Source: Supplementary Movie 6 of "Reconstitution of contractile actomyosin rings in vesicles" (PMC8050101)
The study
The authors encapsulate purified proteins in cell-sized giant unilamellar vesicles made of the lipid POPC. There are no living cells. They vary actin, bundling proteins, membrane linkers and motor protein, and ask how these affect actin organization and the vesicle.

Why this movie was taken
It is part of the experiments in which a motor protein is added to membrane-anchored actin bundles. The vesicles contain 2 µM actin (10% ATTO488-labelled), 2 µM talin and 2 µM vinculin (a deregulated mutant) as bundlers, and 0.1 µM muscle myosin II. Biotin-neutravidin links attach actin to the inner membrane. Green is actin; the grey background appears to be transmitted light. One large vesicle is centred, with others partly in view. Images are projections of confocal slices covering only the vesicle midsection; top and bottom are missing. The recording covers about 2 h. There is no clock: the opening title card gives 2500 x real time, but a later frame is labelled 250 x, so playback speed may change or a section may be replayed. Scale bar 10 µm.

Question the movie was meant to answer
With myosin II present, do the membrane-anchored actin bundles change in arrangement or position over time, and does the vesicle outline change?

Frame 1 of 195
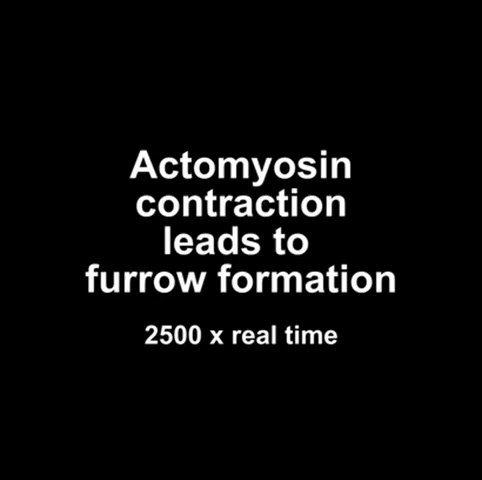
The system is a cell-sized POPC vesicle containing a minimal contractile cortex built from purified proteins. Actin polymerizes into filaments, and talin together with vinculin, mutated so that it no longer holds itself inactive, crosslinks them into bundles. Biotin-neutravidin links tie these bundles to the inner leaflet. Muscle myosin II, at one motor per twenty actins, should assemble into bipolar filaments that use ATP to slide oppositely oriented actin filaments past each other, as known from other reconstituted networks and, in regulated form, from the cytokinetic ring of dividing cells.

The experiment asks where that tension goes. The anchors sit in a fluid lipid bilayer, so a contracting bundle could slide along the membrane and gather into a clump, or it could pull the membrane inward. A lasting indentation also needs spare membrane area or loss of volume, because a taut sphere resists deformation. Osmotic deflation could therefore contribute to any shape change, and the actin and the outline must be followed together.

The vesicle's starting state is not yet visible: this frame is only a title card. Its statement that contraction leads to furrow formation is the authors' conclusion, still to be tested against the coming frames.

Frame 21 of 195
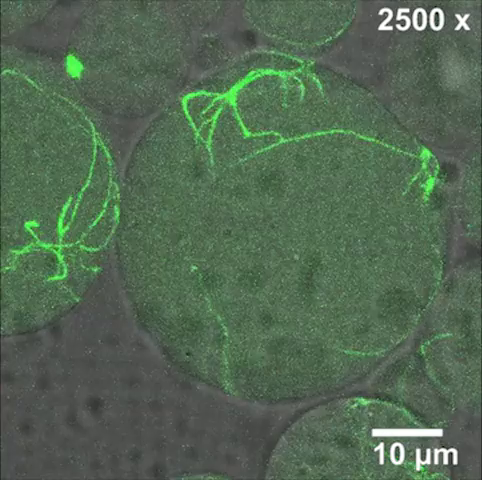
The talin-vinculin bundlers have already gathered actin into a sparse, lopsided network, and the vesicle, nearly 50 µm across, is still close to round. Several bundles in its upper part converge on a bright node and splay out from it. One long bundle runs from this region to a second actin cluster at the membrane, while thinner, separate bundles lie in the lower half. Much of the lower-left membrane has no visible actin, so any tension would be applied unevenly rather than by a closed ring.

The nodes may be places where myosin has pulled bundles together, but crosslinkers zipping crossed filaments could produce them too. Myosin is unlabelled, and a single time point cannot separate the two. The diffuse lumenal signal is probably monomers and unbundled filaments.

The outline is slightly angular at the membrane cluster, but there is no clear furrow. This is the baseline. Because only the midsection is projected, some bundles may continue out of view.

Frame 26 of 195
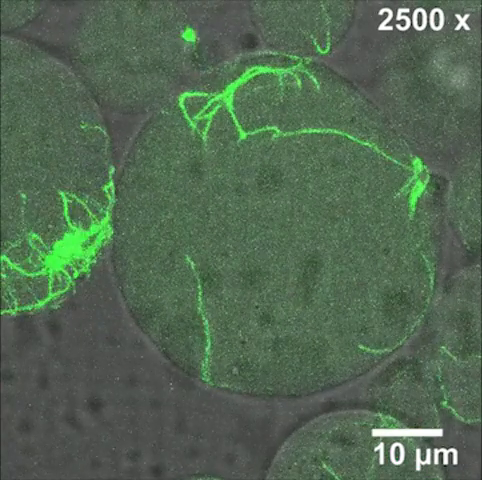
Actin in the adjacent vesicle to the left collapses, the clearest sign so far of contraction. Its arched bundles first gather into a denser mesh, then draw abruptly into a compact clump against the membrane, with short bundles still radiating from it. Slow loading followed by sudden collapse would fit myosin tension building until crosslinks or anchors gave way, but a clump moving into the imaged section could add to the abruptness. That vesicle shows no clear furrow, so this actin has gathered without visibly constricting its membrane.

The central vesicle's network keeps its layout: the upper node persists, and the cluster at the membrane becomes only somewhat more compact. The lower bundle swings a few micrometres sideways at its membrane end, perhaps because its anchors slide in the fluid bilayer. The long connecting bundle fades in part and returns, probably by leaving the section rather than breaking. The outline stays rounded, with the slight corner at the cluster, so any tension here has not yet produced a furrow.

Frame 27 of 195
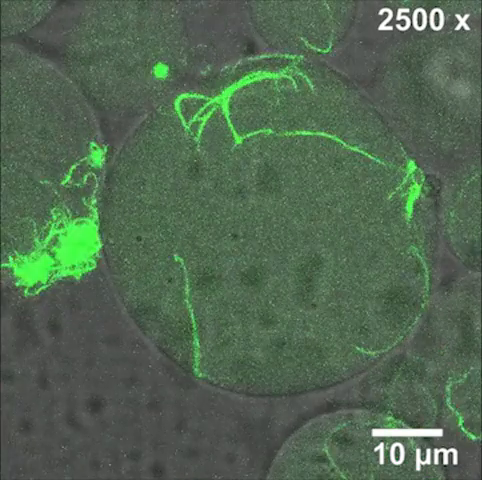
The neighbouring vesicle's network continues its collapse, with the radiating loops and the long bundle along its lower membrane giving way to a larger, two-lobed aggregate fringed by short, curled bundles. A smaller clump gathers higher on the same membrane, but thin, crooked strands still join it to the main mass. Because the surrounding bundles vanish as the clump grows, inward reeling by myosin now explains this better than an aggregate merely entering the section. The two foci are probably local contractions within one linked network, and the curls may be bundles buckled under compression. The lower membrane beside the aggregate also moves inward by about 3 µm and fits closely around it, while the upper membrane hardly moves, so my earlier view that this membrane was unaffected may need revising. Tension passed through the anchors fits; vesicle displacement could contribute, because the vesicle is only partly in view.

The central network shifts about 1 µm, largely together with its membrane, so this is mostly vesicle movement. Its node, connecting bundle and membrane cluster persist without visible collapse or furrowing.

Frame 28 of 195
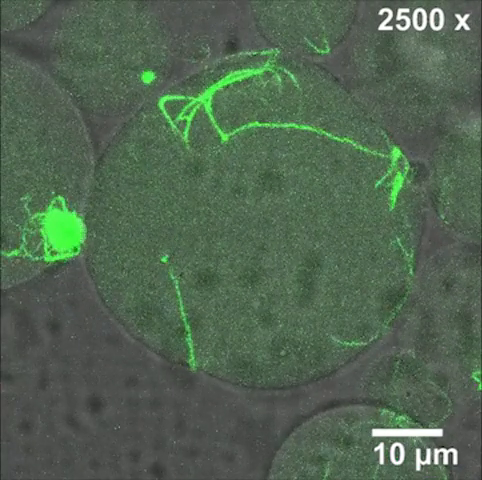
The neighbouring vesicle's network finishes most of its collapse. The two lobes and the clump higher on the membrane give way to one rounded aggregate about 6 µm across, with a few loops and slack bundles trailing from it. Strands had linked the upper clump to the main mass, so myosin probably reeled it in; the clump leaving the section is the alternative.

This vesicle's lower membrane is now smooth, and the trailing bundles have withdrawn up to about 5 µm from it. The membrane does not spring back outward: it stays as far in as before, or slightly farther, while the side facing the central vesicle moves about 3 µm away. The gap therefore comes from actin pulling free of the membrane, with anchors sliding or failing, rather than from recoil. The inward position could reflect displacement of the vesicle, which is only partly in view, or lost volume.

The central vesicle moves about 2 µm toward this neighbour, carrying its node, connecting bundle and membrane cluster with it. Their spacing barely changes and the outline stays round, so its network has neither collapsed nor cut a furrow.

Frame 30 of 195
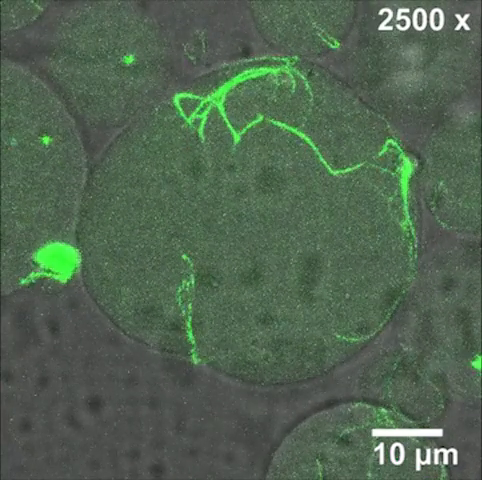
The central vesicle's network begins to rearrange internally. Its long connecting bundle goes from a gentle curve to sharply kinked, with one corner displaced about 5 µm inward, while the node and membrane cluster stay about as far apart. The kinks suggest local sideways pulling or slack fed in by sliding filaments, though bundle parts entering the section could also add visible length. The lower bundle first bends, then appears partly split into a loop, as if it had lost tension or its crosslinks had loosened.

The membrane cluster stretches into a bundle lying along the membrane. The upper network also shifts about 2 µm away from the left-hand neighbour while the facing membrane moves slightly toward it, so this is no longer just vesicle drift: anchors may be sliding, or the vesicle rolling. There is still no furrow.

In the neighbour, the aggregate absorbs or loses its loops, keeping one short tail, and moves 4 µm along the membrane, which fits an actin clump held by mobile lipid anchors.

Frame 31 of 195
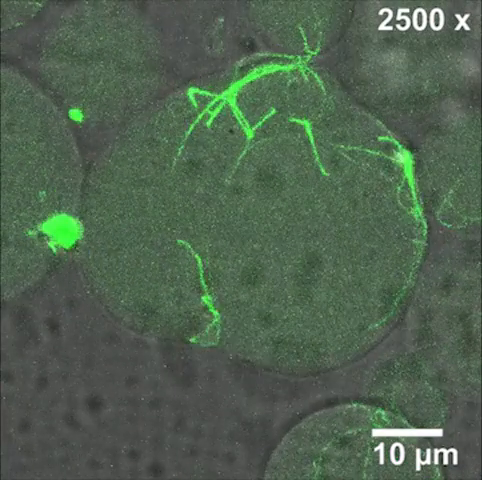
The central network loses its continuous link: the kinked connecting bundle now appears as straight pieces, separated by gaps of a few micrometres, between the upper node and the membrane cluster. In other reconstituted membrane-bound networks, myosin filaments buckle and break actin filaments (PMC3545444), so severing is plausible here, but segments tilting out of the section would look the same. The node's looped end opens and its bundles straighten or splay, so crosslinks have probably been rearranged rather than the network simply carried along.

The lower bundle keeps its attachment while the membrane beneath it moves inward by about 2 µm and flattens at its foot. The flank between the upper network and the membrane cluster flattens too, while the side beyond the cluster moves slightly outward, so the vesicle becomes angular where actin meets it. A pull through the anchors fits, with vesicle drift or crowding as alternatives; it is not yet a furrow.

The neighbour's compact aggregate slides about 4 µm back along the membrane, undoing its previous shift without dispersing. Contraction has left a stable clump that wanders on mobile anchors, or rocks with its vesicle, rather than travelling one way.

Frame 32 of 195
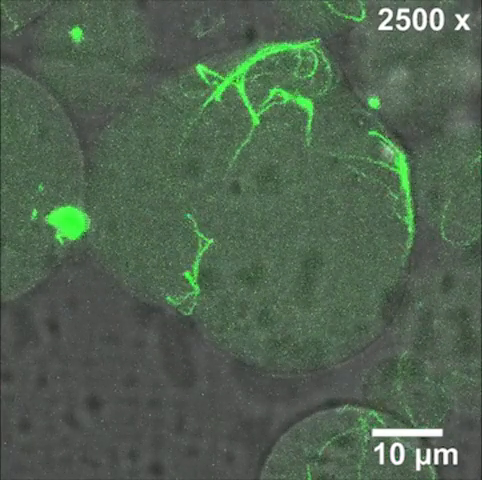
The central vesicle begins to furrow where actin is attached. At the foot of the lower bundle, the membrane is drawn inward by another 3 to 4 µm and turns from flat to slightly concave. On the other side, the stretch between the upper network and the membrane cluster also becomes shallowly concave, and the membrane bearing the cluster flattens and moves inward by about 2 µm. Inward motion on both sides argues against simple drift. The foot faces open fluid, so a pressing neighbour does not explain that indentation; myosin tension passing through the anchors fits best, and lost volume could supply the slack. Both indentations are only about a micrometre deep, and the midsection cannot show whether they join around the vesicle.

The membrane-bound bundle straightens and loses its long curved tail, as if shortening, though the tail may have left the section. The lower bundle sharpens into a zigzag, suggesting buckling.

The upper network rises about 2 µm with its membrane. Its two separated pieces are continuous again, so part of the earlier break was probably tilting out of section rather than severing; the gap to the membrane cluster remains. The left-hand neighbour's aggregate shifts only slightly, staying compact.

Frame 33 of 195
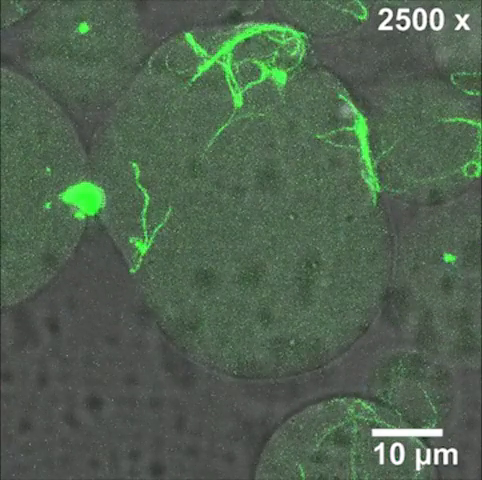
The central vesicle elongates, going from nearly round to about 50 µm long and 40 µm wide, narrower in its upper half. The side bearing the membrane-bound bundle moves inward by about 5 µm and flattens. Contracting bundles could drive this, but a neighbouring vesicle has pressed up against this stretch, so crowding may help here.

The shallow indentation does not deepen into a cleft; it travels. The lower bundle's foot slides about 9 µm along the membrane toward the left-hand neighbour, taking the indentation with it, and the membrane it leaves bulges outward. On the opposite flank, the membrane-bound bundle's lower end also moves toward the upper end. In-plane rolling would carry both round in the same sense, but they turn in opposite senses, so sliding of anchored actin through the fluid bilayer fits better. In other vesicles with firmly linked cortices, contraction slid the cortex to one side and deformed the membrane only minimally (PMC9594324). The foot and membrane cluster stay about as far apart, so the actin is not yet shortening across the vesicle.

Local contraction is clearer. One kinked bundle of the upper network draws into a compact node, losing most of its hanging arm, and the lower bundle's looped foot condenses into a focus with two straighter arms, as expected if myosin gathers filaments.

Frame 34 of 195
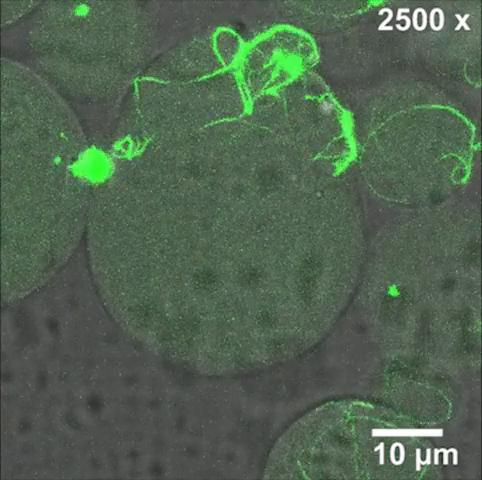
The central vesicle's actin draws together toward its upper end, and across the vesicle it now shortens as well as slides. The lower bundle's two arms give way to a curled tangle about 14 µm higher along the membrane, while the upper network's hanging node barely moves, so their separation falls from about 25 to 18 µm. Curling suggests that myosin sliding buckled the bundle as its anchors slipped through the fluid bilayer, though parts may have left the section. A bent bundle now links the upper network to the membrane above the tangle, and the compact node swells into a dense, fan-shaped aggregate.

The outline becomes pear-shaped: a rounded, largely actin-free body about 40 µm wide below a narrower, actin-rich cap. The membrane-bound bundle's lower end turns inward by about 5 µm opposite the tangle, so actin sits on both sides of the shoulder where the body narrows into the cap. The shallow furrow has thus moved up the vesicle with the actin instead of cutting across it. Neighbours press on both flanks, so crowding may help shape the shoulder, and there is no deep constriction.

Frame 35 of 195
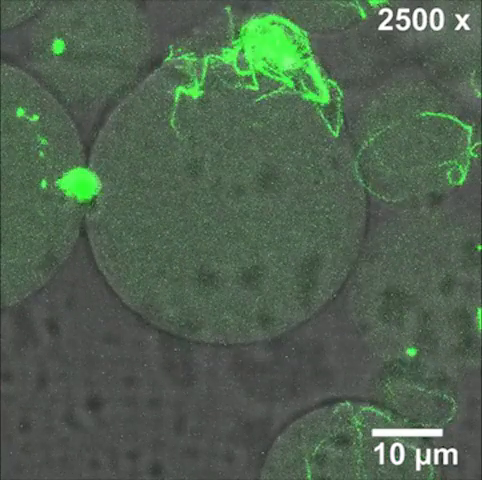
The central vesicle's network now collapses, as its neighbour's did. The separate node, arch and hanging bundles give way to one dense aggregate about 10 µm across in the upper cap. Both flanks feed it: the curled tangle leaves its place beside the left-hand neighbour, probably becoming the kinked bundle about 11 µm nearer the aggregate, and the opposite membrane-bound bundle's lower end retreats about 5 µm. Arrival of material from both sides favours myosin reeling over drift, though actin entering the section could add to the density.

The shallow furrow is lost as actin leaves it: the shoulders disappear, the membrane left behind rounds into a smooth, nearly actin-free arc, and the lower pole rises 4 to 5 µm. Bilayer tension restoring a sphere once anchors slid or failed would explain this. The aggregate sits partly beyond the rounded body's curve, in a small cap, with bundles spread across its base. Any constriction would now be there; the membrane around the cap is too faint to confirm one.

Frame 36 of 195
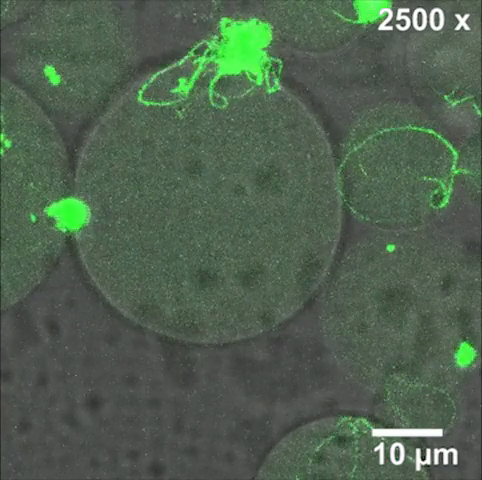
The central vesicle's network compacts further into its cap. The long arm and loop on the flank facing the right-hand neighbour disappear, leaving one short loop about 6 µm closer to the aggregate once vesicle movement is allowed for. The aggregate becomes a solid, knobbly mass about 8 µm across. Myosin reeling in the arm, with its anchors sliding or failing, fits best, though the arm may have left the section. On the opposite side, the kinked bundle's node moves closer and the bundle opens into a broad loop, probably slack with little tension.

Most of the aggregate now projects beyond the rounded, actin-poor body, with bundles hanging from its base into the body. The body narrows slightly, from about 42 to 40 µm, and its membrane turns more sharply towards the aggregate on the arm's former side. This is compatible with a small actin-filled bud with a constriction at its base, but the bud's own membrane is still unresolved.

The right-hand neighbour keeps an arched bundle along its membrane, so collapse is not synchronous between vesicles.

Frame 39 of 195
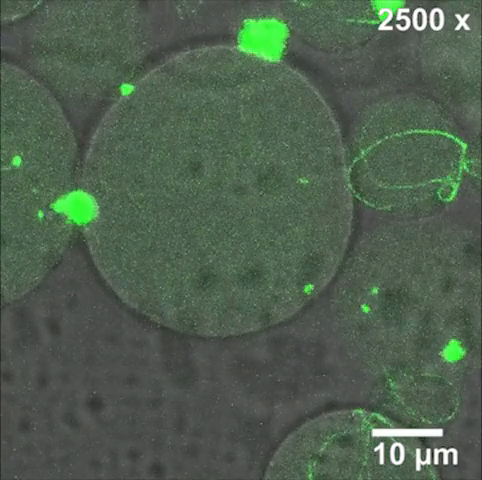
The central vesicle's network finishes contracting: the broad loop on the side facing the left-hand neighbour shortens steadily, from reaching about 11 µm out from the aggregate to a small tangle, then one loop of a few micrometres, then nothing. The bundles hanging into the body also vanish, leaving a blunt-edged mass about 7 by 6 µm. Progressive shortening toward a persistent aggregate favours myosin reeling over the bundle leaving the section.

The membrane behind it relaxes into a smooth arc, now traceable to the aggregate's base, and the body stays about 40 µm wide. Most of the actin still lies beyond this arc, consistent with a small actin-filled bud, but I see no resolved neck or bud membrane, so last time's constriction at the base remains unproven.

Tiny actin specks appear across the body, probably unlinked fragments left behind or drifting into section. The right-hand neighbour's arch persists and now forms most of a tilted ring, so it has not collapsed.

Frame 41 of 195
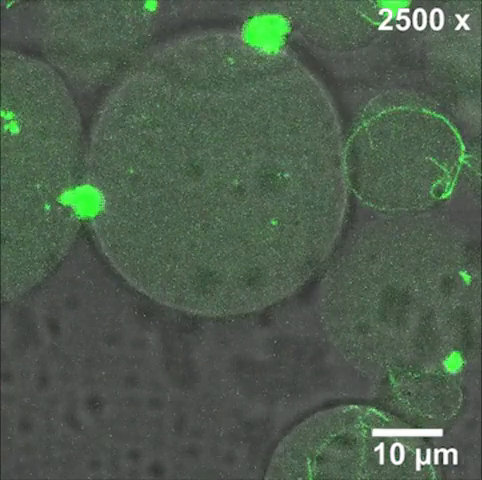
The central vesicle's actin has reached a stable end state: contraction has used up the visible bundles, so myosin has little left to reel in. Its aggregate stays about 7 by 6 µm, only rounding slightly at its corners, and moves a micrometre or so with the vesicle. Most of it still lies beyond the body's smooth arc, as in a small bud, but a neck or bud membrane is still not resolved. The body's section narrows by another 2 µm or so although the actin has stopped changing, so that narrowing need not be driven by contraction; lost volume or a shift relative to the section would do. Small actin specks in the body change places from frame to frame, fitting mobile remnants no longer tied to a network.

The right-hand neighbour behaves differently. The inner strand of its tilted ring disappears and the ring opens into an almost complete loop, 14 to 17 µm across, hugging the membrane, while its curled side branch persists. It looked similarly open before it appeared flattened, so the ring is probably tilting through the section rather than being remodelled. It has not constricted the membrane, so a ring alone does not make a furrow here.

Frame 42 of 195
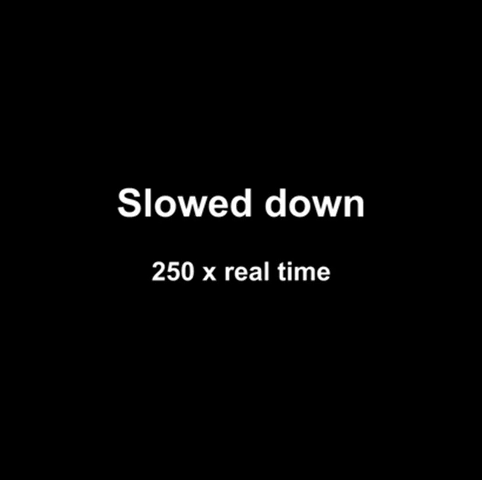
No vesicle is visible here: a title card announces that what follows is slowed to 250 times real time, a tenth of the earlier rate. If the recording is replayed, a network that reappears uncollapsed will be the same contraction seen again, not recovery of the spent aggregate or a second round of myosin activity.

The slower pace, if it shows intermediate states, could settle what the fast version left open. Myosin reeling should shorten bundles continuously toward a persistent node, whereas bundles tilting through the section should fade and return. Snapping or sliding anchors should let membrane round up just after the actin leaves it. A true furrow should narrow at the aggregate's base while the actin contracts; if vesicle crowding or volume loss drives the shape change, the outline could deform first. For now, the central vesicle's collapse into a membrane-bound aggregate is well supported, but its bud neck remains unproven.

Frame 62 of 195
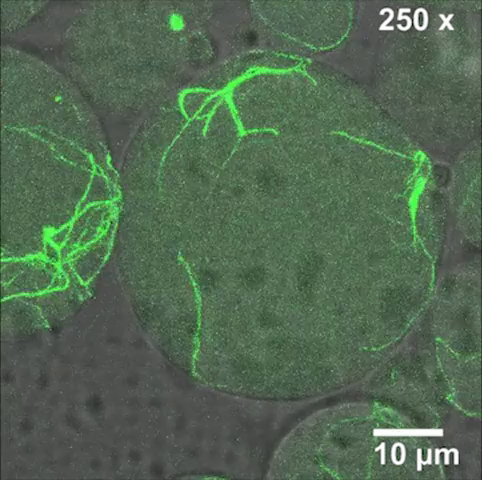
The replay has returned to the system before its collapse: the central vesicle is again nearly round, about 46 by 50 µm, and its bundles are spread out. This is the same contraction shown again, not relaxation of the spent aggregate. The left-hand neighbour's mesh is also still open, with bundles converging on a node, so the replay starts before its collapse too.

The central vesicle's upper node joins a thick trunk to splayed, looped and branched arms, while the membrane cluster is a dense spindle with frayed strands and a tail along the membrane. Between them the connecting bundle shows a gap of roughly 8 µm; because an earlier view showed it fading and returning, this is probably a part outside the section rather than a break. Myosin may already be loading these nodes, but no tension is visible in the outline. A vesicle above holds only a compact clump, perhaps from earlier contraction.

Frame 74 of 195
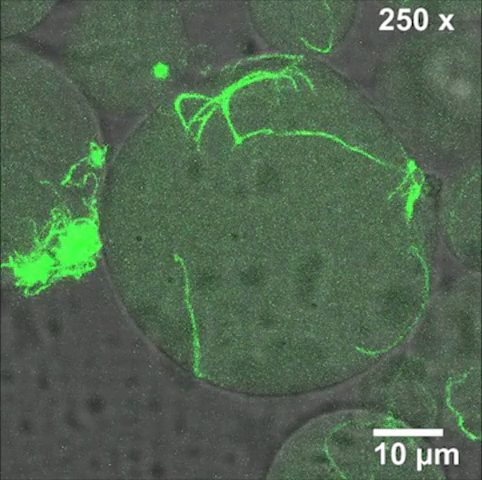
The left-hand neighbour repeats its collapse, and the sequence favours myosin reeling. Its open mesh first becomes a dense core with taut bundles still radiating from it, then a two-lobed aggregate fringed by curled, slack strands. The smaller clump beside the membrane stays joined to the aggregate by thin, crooked strands, so the network is contracting toward more than one focus without tearing apart.

That vesicle's lower edge moves inward by about 5 µm and fits closely around the aggregate, while its upper edge hardly moves. Drift alone does not explain this; anchors probably passed tension to the membrane before failing or sliding. The replay only holds the same time points longer, so faster steps remain unseen.

The central connecting bundle is continuous across its former gap, so that gap was not a lasting break. The membrane cluster shortens, suggesting local compaction or a tail out of section, but its distance from the node barely changes and no furrow forms.

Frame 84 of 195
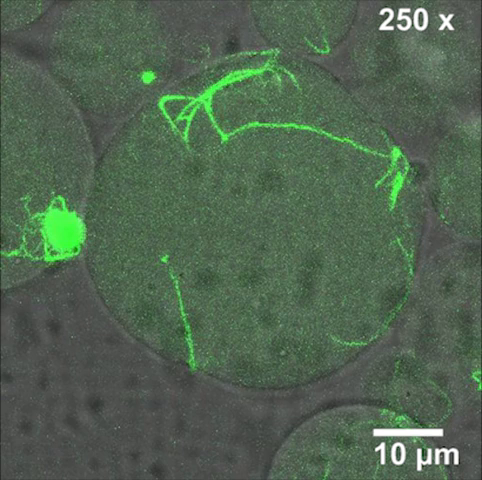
The left-hand neighbour's network finishes pulling itself together. Its two lobes merge into one rounded aggregate about 6 µm across, and the clump higher on the membrane disappears, leaving a short loop on the aggregate's upper side. Because crooked strands joined that clump to the main mass, myosin reeling it in now looks likelier than the clump leaving the section.

Some strands still trail into the lumen, and an angular bundle under the aggregate stays close to the membrane, so some anchoring probably survives. Farther along, the membrane is smooth and lies several micrometres beyond the trailing actin. It has not moved back outward, so the gap shows actin withdrawing as anchors slide or fail, not membrane recoiling once the load was released. These are the same time points seen in the fast version, so they are not independent confirmation.

The central vesicle drifts about 2 µm toward this neighbour and carries its whole network along. Its connecting bundle now reaches the membrane cluster unbroken, yet node-to-cluster spacing hardly changes and no furrow forms: a linked network has not yet contracted as a whole.

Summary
Talin and vinculin bundle actin, neutravidin ties the bundles to a fluid POPC membrane, and unlabelled myosin II probably supplies the tension. There is no clock; spreading about 2 h evenly over frames 21-41 gives roughly 6 min per frame. At the start (frame 21) the central vesicle was nearly round, with a sparse, lopsided network. The left-hand neighbour's network collapsed first, into a membrane-bound clump that then wandered back and forth (frames 26-31, about 30-60 min). The central network kinked and rearranged (frames 30-32, about 55-65 min), and the membrane became shallowly indented where actin was attached (frame 32). As the actin slid toward the upper end, the vesicle elongated and became pear-shaped (frames 33-34, about 70-80 min). The bundles were then drawn into one aggregate (frames 35-39, about 85-110 min), and the actin-poor membrane rounded up. The aggregate was stable by frame 41, about 2 h. Frames 62-195 replay frames 25-39, each time point simply held about ten times longer, so the replay adds no intermediate steps.

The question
The movie answers the first part clearly: anchored bundles change both arrangement and position. They shorten, curl and slide along the membrane into an aggregate, in the neighbour (frames 26-28) and the central vesicle (frames 33-39). The outline also changes. At the foot of the lower bundle the membrane goes from convex to slightly concave (frames 28-32), the opposite flank dips too, and the narrowing moves up the vesicle with the actin (frames 33-34) before disappearing when the actin clusters (frame 35). This order, furrow then cluster, supports the authors' description, but the furrow is shallow, only about a micrometre below a straight line, and short-lived. Part of it faces open fluid, so crowding does not explain all of it, although neighbours press on both flanks later. At the end, actin projects beyond the body in a possible bud, with no resolved neck. Without a myosin-free control, and with the poles missing, contraction is not proven as the sole cause.

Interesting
First, the indentation travels instead of deepening. The actin on the two flanks slides in opposite senses toward the same end (frames 32-34), which in-plane rolling cannot do, and the membrane rounds up once the actin has gone (frame 35). Slippage on a fluid bilayer and scarce spare membrane are the limits named in a review of such systems (PMC9594324). Confidence is moderate; tracking labelled neutravidin, or using a less fluid membrane, would test whether anchors travel with the actin.

Second, the right-hand neighbour's actin forms a nearly complete ring that does not constrict its membrane (frame 41), while other networks collapse. Rings may lack enough myosin, opposed filament polarity or firm anchors. I am confident of the difference, not its cause; labelled myosin and varied biotin-lipid density would test it.

Third, the central body narrows from nearly 50 to about 38 µm across (frames 21-41), still narrowing after the actin has settled. If the section stayed at the equator, a sphere would have lost more than half its volume and about 40% of its surface, so a shift relative to the section, or membrane hidden in a bud, must be considered along with deflation. Confidence is low to moderate; full-height stacks with a volume dye and a membrane dye would separate these and reveal any bud.

